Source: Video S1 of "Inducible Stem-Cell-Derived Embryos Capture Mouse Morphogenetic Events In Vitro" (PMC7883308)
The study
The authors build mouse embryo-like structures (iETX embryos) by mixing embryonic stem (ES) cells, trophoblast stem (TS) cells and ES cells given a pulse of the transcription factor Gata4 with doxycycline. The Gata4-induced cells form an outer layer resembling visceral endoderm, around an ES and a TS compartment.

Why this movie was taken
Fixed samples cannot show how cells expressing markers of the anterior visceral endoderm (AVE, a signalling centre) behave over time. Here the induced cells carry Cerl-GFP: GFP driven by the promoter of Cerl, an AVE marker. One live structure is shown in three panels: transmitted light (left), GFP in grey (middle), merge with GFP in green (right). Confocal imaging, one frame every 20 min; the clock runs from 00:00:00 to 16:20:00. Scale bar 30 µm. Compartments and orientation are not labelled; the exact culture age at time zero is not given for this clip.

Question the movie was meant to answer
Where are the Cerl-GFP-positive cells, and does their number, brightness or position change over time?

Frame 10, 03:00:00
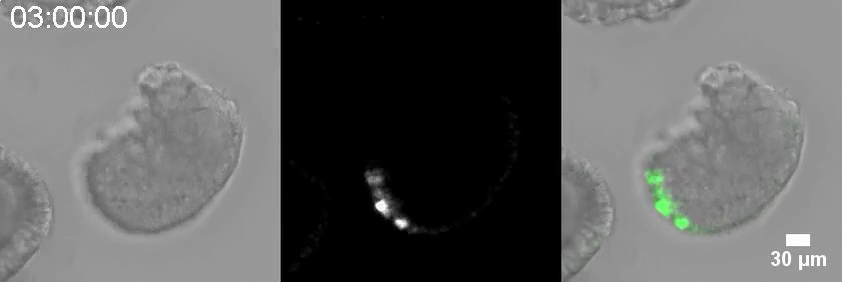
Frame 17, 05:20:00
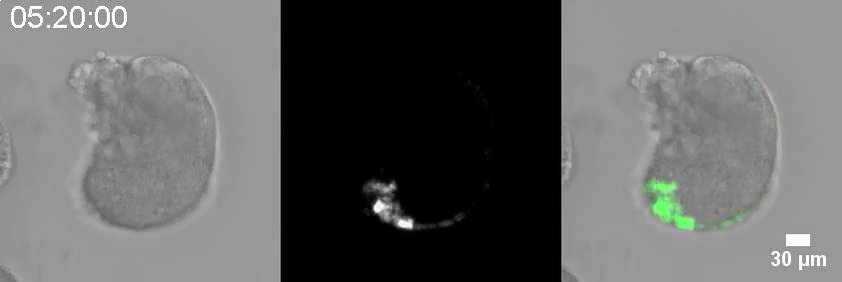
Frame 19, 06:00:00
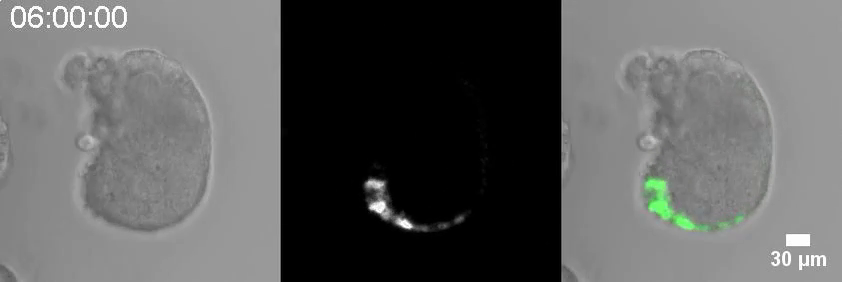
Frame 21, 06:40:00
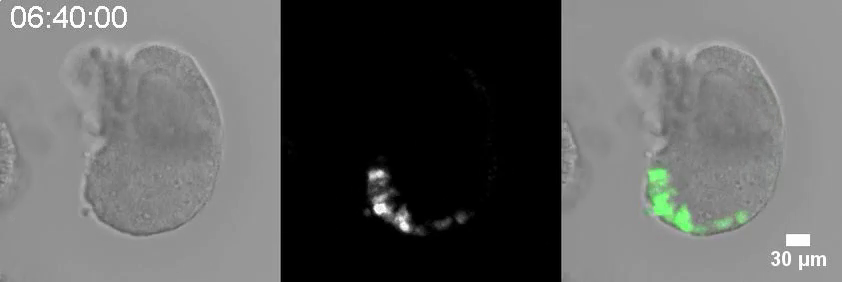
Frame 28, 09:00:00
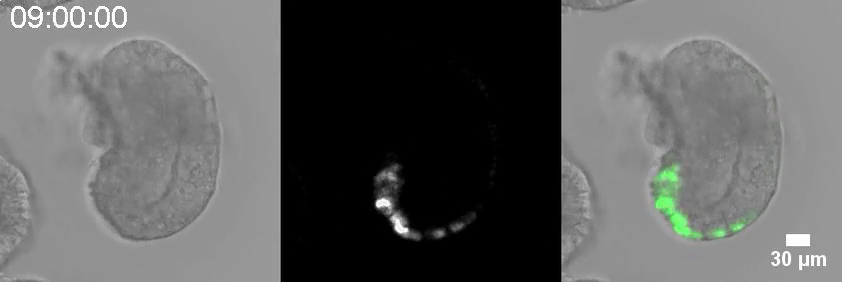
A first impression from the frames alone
The body may turn inside a held outer layer while the Cerl-GFP cells stay almost still in the field. Seen: from 03:00 to 09:40 the body outline swings back by roughly 40°, while the bright cells keep nearly the same place in the field and so gain about 55-60 µm along the body. Between 00:00 and 03:00 they mostly turned with the body. Cells on the convex side move toward the tip in step with the bright ones, so a wide stretch of the layer takes part. Established: AVE cells in embryos move by rearranging with neighbours over a stationary epiblast. Inference: besides crawling, the outer layer could be held by the dish or neighbouring structures while the ES/TS core rotates under it, or cell traction on the basement membrane could itself turn a free-floating body. Shape change at the deepening notch may also imitate part of the rotation.

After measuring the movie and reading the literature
Body wobbles while marker cells keep migrating
One embryo-like structure swings back by about 40° while its glowing signalling cells seem to stay put, but step-by-step measurement shows the cells are carried along by each swing and also creep forward, which fits ordinary cell migration on a wobbling body better than a core turning inside a held skin.

First, the limits. This is one structure. Neighbour exchange and the unlabelled outer layer could not be followed, so sheet slip was tested only through the Cerl-GFP cells. No movie is a clean no-rotation control: in Video S2 rotation was judged by eye and the body grew into its well.

The first reader saw a real thing. Between 03:00 and 09:40 the body swings back by about 40° while the patch ends about 4 µm from where it began. Video S3 is this same stretch, with about 40° of rotation removed by the authors. In its frame the five tracked cells move 27-62 µm net, and 2 of 2 convex-side cells move toward the tip. Only the two leading bright tracks are near the reader's 55-60 µm; my whole-patch estimate is 39 µm.

Does the core turn inside a held skin? If so, GFP should ignore each swing. Instead it turned the same way as the body in 10 of 10 swings above 5°, in both directions, though weakly in 2. In frames 10-30 the slope is 0.85 (95% CI 0.60-1.03), with a steady extra -2.5° per 20 min; 18 of 20 steps have the advance in the same sense. The swing is over by frame 18 (+35°, then +4°), yet the advance relative to the whole body continues at 2.9° and then 2.7° per frame.

Measurements that cut the other way or add doubt: the all-frame slope CI (0.71-0.96) lies below 1; the advance was slower in frames 1-10; and the ES half turned less than the TS half (+15.5° against +46.6°), so notch bending is part of the 'rotation'. Relative to ES interior texture the slope still excludes zero (0.83-0.86, CI 0.46-1.08), but the advance is uneven, 1.3° per frame during the swing and 2.2° after. A held layer would predict the reverse.

The best reading, about 85%, is ordinary migration on a wobbling, bending body, with the two motions cancelling in this window. The cause of the wobble is untested. The gastrulation movie also turns, about -48°.

The paper reports the migration, plots it and says drift was corrected first. That other Epi-VE cells move with the AVE is known in embryos. What is left as new is technical: the split between wobble and advance in one clip. A small traction-driven turn remains possible but unshown. Low interest.

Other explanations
1) Outer layer held by dish or neighbours while the core turns: about 4%. For: net patch shift only 4 µm; all-frame slope slightly below 1. Against: 10 of 10 large swings carry the GFP along; advance continues in frames 18-30 with the body nearly still; ES-frame advance is smaller, not larger, during the swing. The neighbour at the left edge comes and goes (edge 0, 69, 16 px in frames 7, 11, 18), but contacts out of plane or with the dish are not visible.

2) Traction of the migrating cells turns the body: about 5% as a main cause. For: in frames 10-18 the body turns opposite to the advance. Against: bursts up to 14° per step in frames 10-30 (larger in 1-10) with GFP carried along; frames 1-10 turn the other way; only +4° in frames 18-30 despite continued advance. A small contribution is not excluded.

3) Notch bending alone: about 4%. A real contributor (ES +15.5°, TS +46.6°), but GFP still moves -37° relative to ES interior.

4) Display alignment centred on the patch: could make the position look fixed. Methods describe alignment for tracking; whether Video S1 was aligned is not stated. It could not create the advance along the body. Not testable.

5) New GFP onset instead of movement: about 2%. Five individual cells are tracked. Weak GFP on the convex side is partly new expression.

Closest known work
Nearest: PMC3042994 (passages opened). In embryos, non-AVE cells over the epiblast ahead of the AVE move directionally like AVE cells, 'part of a broader process of movement among all the cells of the Epi-VE', with neighbour exchange; VE over the ExE is static. Same: more than the leading cells move. Differs: real embryos, outlines resolved.
PMC7883308 (source, passages and Figs 3 and S3 opened): same structure and interval, migration after alignment.
PMC3274502 (passages opened): migration in an intact sheet by intercalation, with rosettes.
PMC4216468 (passages opened): review; active migration, then passive lateral displacement.
Abstracts or openings only: PMC6553843, PMC11511681, PMC2914637, PMC4686989 (model of rotating sheets).
Left as new: only the measured split between body wobble and cell advance in this one clip, a technical point.

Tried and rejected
Mask major-axis orientation: rejected, corrupted by debris and a merged neighbour (-59° at frames 12-13). First registration chain: poor fits at 11->12 and 13->14 (NCC 0.66, 0.44; total swing in frames 10-30 about 32°); redone with shifted starts (0.82, 0.89; 39°). Angular kymograph of the outer layer: the 0-34° sector locks on the image edge, 280-325° has correlation 0.58 and drifts -6°, and the weak convex sector sums to only 12° with step noise up to 8°. The last, taken at face value, is less than the 38° of the bright patch and speaks against convex cells moving fully 'in step'; I do not rely on it. mmc3: GFP 'top' edge hardly moved in frames 32-41 (376 to 369 px), then rose to 214 px by frame 59, while the body also grew and filled the well, so this is not a clean no-rotation control. mmc6: its GFP is mostly the ES core, so agreement with body rotation (-51° against -48°) says nothing on the outer layer.

